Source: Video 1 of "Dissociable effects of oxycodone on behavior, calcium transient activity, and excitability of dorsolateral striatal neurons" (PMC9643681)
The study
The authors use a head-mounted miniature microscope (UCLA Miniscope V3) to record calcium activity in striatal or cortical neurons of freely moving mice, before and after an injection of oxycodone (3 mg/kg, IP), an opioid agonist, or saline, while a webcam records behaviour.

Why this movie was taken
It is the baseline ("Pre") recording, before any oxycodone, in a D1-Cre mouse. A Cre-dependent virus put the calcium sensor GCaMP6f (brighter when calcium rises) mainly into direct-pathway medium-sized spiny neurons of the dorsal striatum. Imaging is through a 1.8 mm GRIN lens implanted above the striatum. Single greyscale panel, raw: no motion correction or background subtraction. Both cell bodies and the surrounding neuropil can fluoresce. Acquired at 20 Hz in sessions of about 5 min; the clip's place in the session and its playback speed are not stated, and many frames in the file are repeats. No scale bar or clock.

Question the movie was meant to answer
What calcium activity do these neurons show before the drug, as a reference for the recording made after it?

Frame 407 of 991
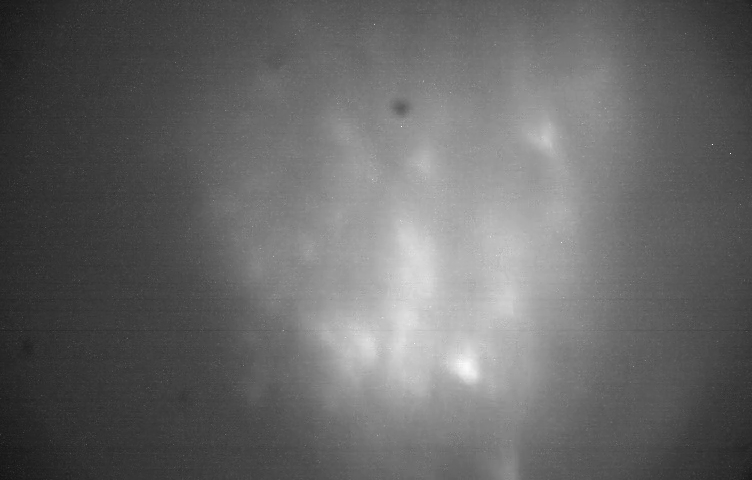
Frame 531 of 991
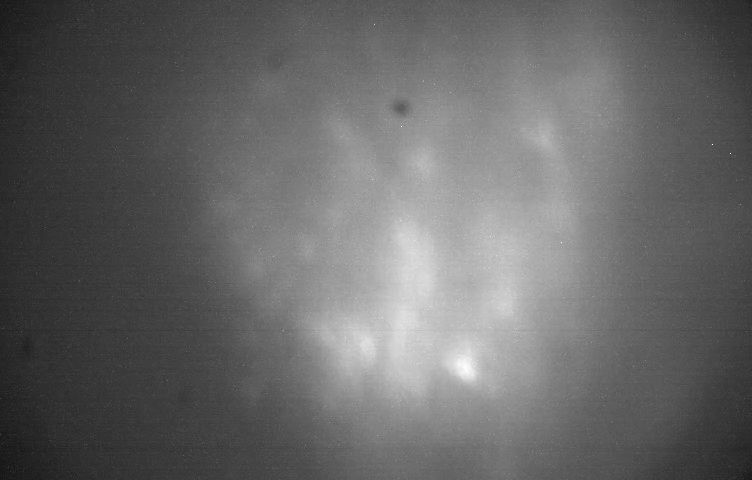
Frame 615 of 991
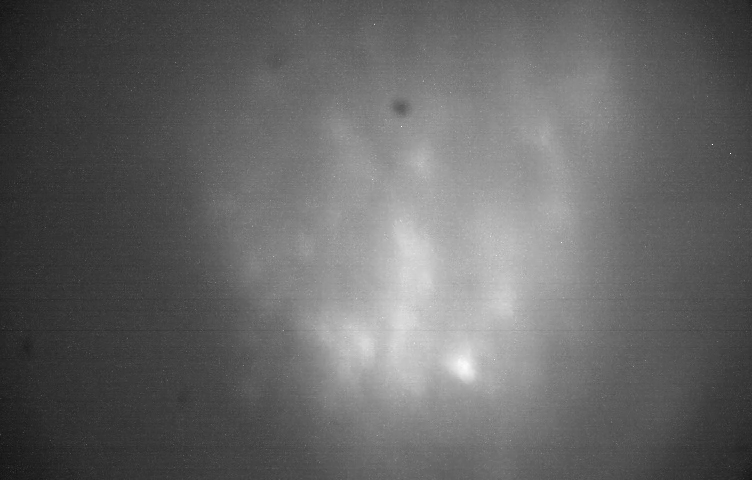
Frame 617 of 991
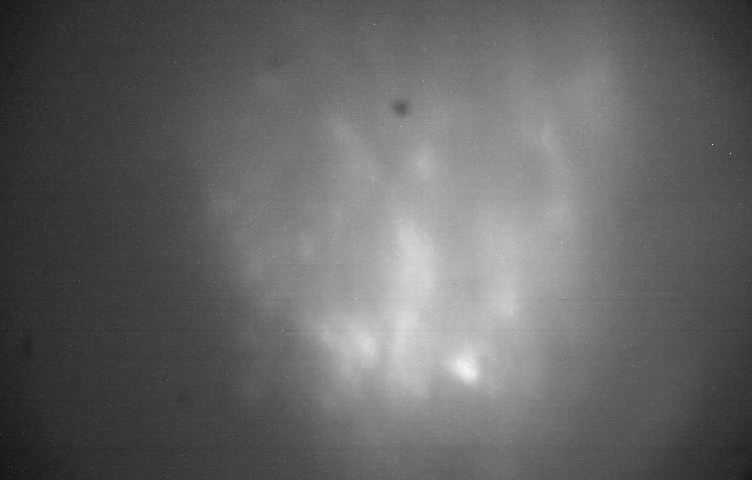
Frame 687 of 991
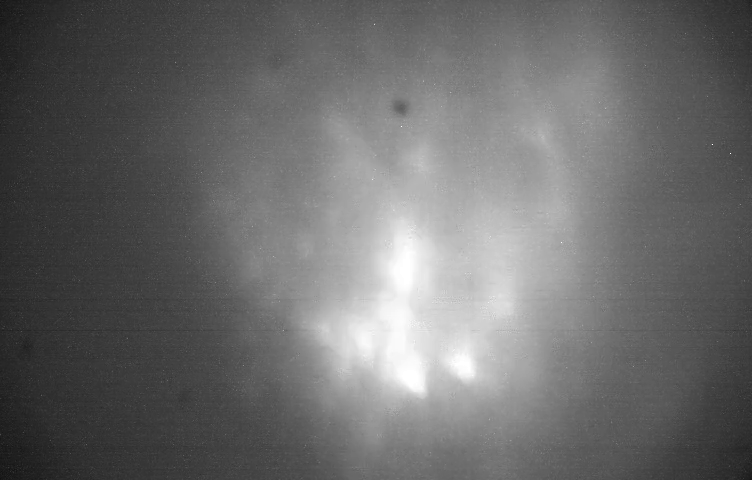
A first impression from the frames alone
One neuron builds calcium in steps and takes far longer than any other source to lose it. Seen: the faint streak sharpens into a compact soma-like spot by 397, is still clear at 425-538 and is faint again only by 595-615. Other transients in the same clip halve within about four to eight frames. Established: sensor decay is common to all the cells at similar calcium and expression, so the sensor alone does not easily explain one slow cell. Inference: prolonged or dwindling firing, a plateau-like depolarised state, slow clearance, heavy indicator buffering, or a non-spiny cell labelled because labelling was only mainly in direct-pathway neurons. A calcium state this long could dominate an average baseline rate if events are merely counted.

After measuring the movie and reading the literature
One striatal neuron keeps calcium high unusually long
In a baseline recording from one mouse's striatum, one of ten measured cells raised its calcium in stages and lost it about ten times more slowly than the other nine, a real signal seen once, whose cause the movie cannot show.

Striatal spiny neurons usually show brief calcium transients separated by silence. In this baseline clip 1 of 10 measured active sources does something different, once. After motion correction and subtraction of local background, it begins to brighten near frame 320, sits on a low shelf until about 367, climbs to a peak at 397, and reaches baseline only around 600-615. It takes 66 frames to halve; the other nine take 4-12. Its fitted decay constant is about 107 frames, against 5-13 for seven others. The difference image is a compact spot. Six landmarks do not follow it, and the trace is the same under either alignment. Focus drift, motion and compression therefore do not explain the main event. 'Steps' is fair for the rise; the bumps on the way down partly coincide with neuropil, and the smaller slow changes elsewhere in the clip may include motion.

The cause is untested, and the tests that would settle it need the raw recording, spikes or histology. Because the rise is slow as well as the fall, slow decay alone is not enough. If this cell's sensor decayed as its neighbours' did, calcium would have to be driven through most of the event. I infer prolonged, dwindling firing as the simplest reading, at about even odds. Against it, the cell never shows a fast transient, which keeps slow clearance in a heavily loaded cell open. A store-driven oscillation or an off-target cell type also remain.

Repetition is weak. The same cell after the drug cannot be tested because its brightness follows movement. Neither testable striatal movie has so slow a cell (0 of 16 and 0 of 4). In cortex, 3 of 18 sources were about as slow, so this time course is not peculiar in itself.

The text I read does not discuss the event; some supplementary figures were not viewed. Fig 2A appears to show this field inverted, with this cell present before and after oxycodone, and Fig 3A plots one unusually broad event among the direct-pathway baseline traces, which I cannot tie to this cell. Methods state that traces with continuous baseline shifts were removed by hand and peaks counted by threshold. Such a cell would probably be dropped or add little to a rate, so the worry that it dominates average rates is not supported (inference).

Slow calcium events in single striatal neurons are known from slices, lasting up to 300 s. What is left as new is one awake example without a clock: genuine but modest.

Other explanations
1. Slow clearance, heavy sensor load or an unhealthy cell (about 24%). For: no fast decay seen in this cell; raised resting signal; margin of the labelled field. Against: slow decay alone does not give the 325-367 shelf and slow rise; it returns to baseline; it is not the brightest cell at rest. Untested. 
2. Store-driven slow calcium oscillation (about 10%). For: known in striatal neurons in slices. Against: those last up to 300 s at about 0.001 Hz; no clock or drug test here. Untested. 
3. Labelled non-spiny or tonically active cell (about 7%). For: labelling only mainly direct-pathway. Against: no marker; shape not diagnostic. Untested. 
4. Movement, focus or compression artefact for the main event (about 6%). Tested and disfavoured: landmarks flat, alignment immaterial, event not set by codec refreshes. Still live for the small late drifts; motion dominates this cell in Video 2. 
5. Two overlapping sources or out-of-focus neuropil (about 3%). Against: compact, constant shape.

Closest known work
Nearest opened: PMC6927941 (opened, passages): spontaneous slow calcium oscillations in striatal GABAergic neurons in slices, up to about 300 s, store-operated. Same: slow single-neuron striatal calcium. Differs: slices, Fura-2, TTX, far slower, mechanism tested. Left as new: only one awake, undrugged example with a GCaMP6f miniscope, with unknown mechanism. 
PMC9643681 (source, opened): cell seen in a projection; one broad D1 event plotted, not discussed. 
PMC11057506 (opened, passages): GCaMP6f miniscope imaging of striatal neurons with soma decay constants and outliers plotted; the passages read do not describe a prolonged cell. 
PMC11265795 (opened, passages): aberrant calcium microwaves after viral sensor expression in hippocampus; spreading events, different area. 
Abstract only: PMC3893197 (TTX-resistant slow oscillations in striatal neurons and astrocytes, slices); PMC3790310 (longer corticostriatal responses in direct-pathway cells, slices); PMC6338468 (cholinergic interneuron imaging).

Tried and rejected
Focus or motion artefact for the main event: rejected. 
Codec stale blocks: refresh jumps at 251, 499, 749 and 875, but the event starts, peaks and mostly decays between refreshes. 
Repeat in Video 2: apparent slow activity proved motion-locked (r = -0.90 this cell, -0.93 a neighbour), and the tracker hit its 9 px limit late in the clip. Not usable. 
Registration in Videos 3-4 had gross outliers, so only clear transients were used. 
Converting to seconds: no valid clock. Ratios within the movie hold only if playback speed is constant.

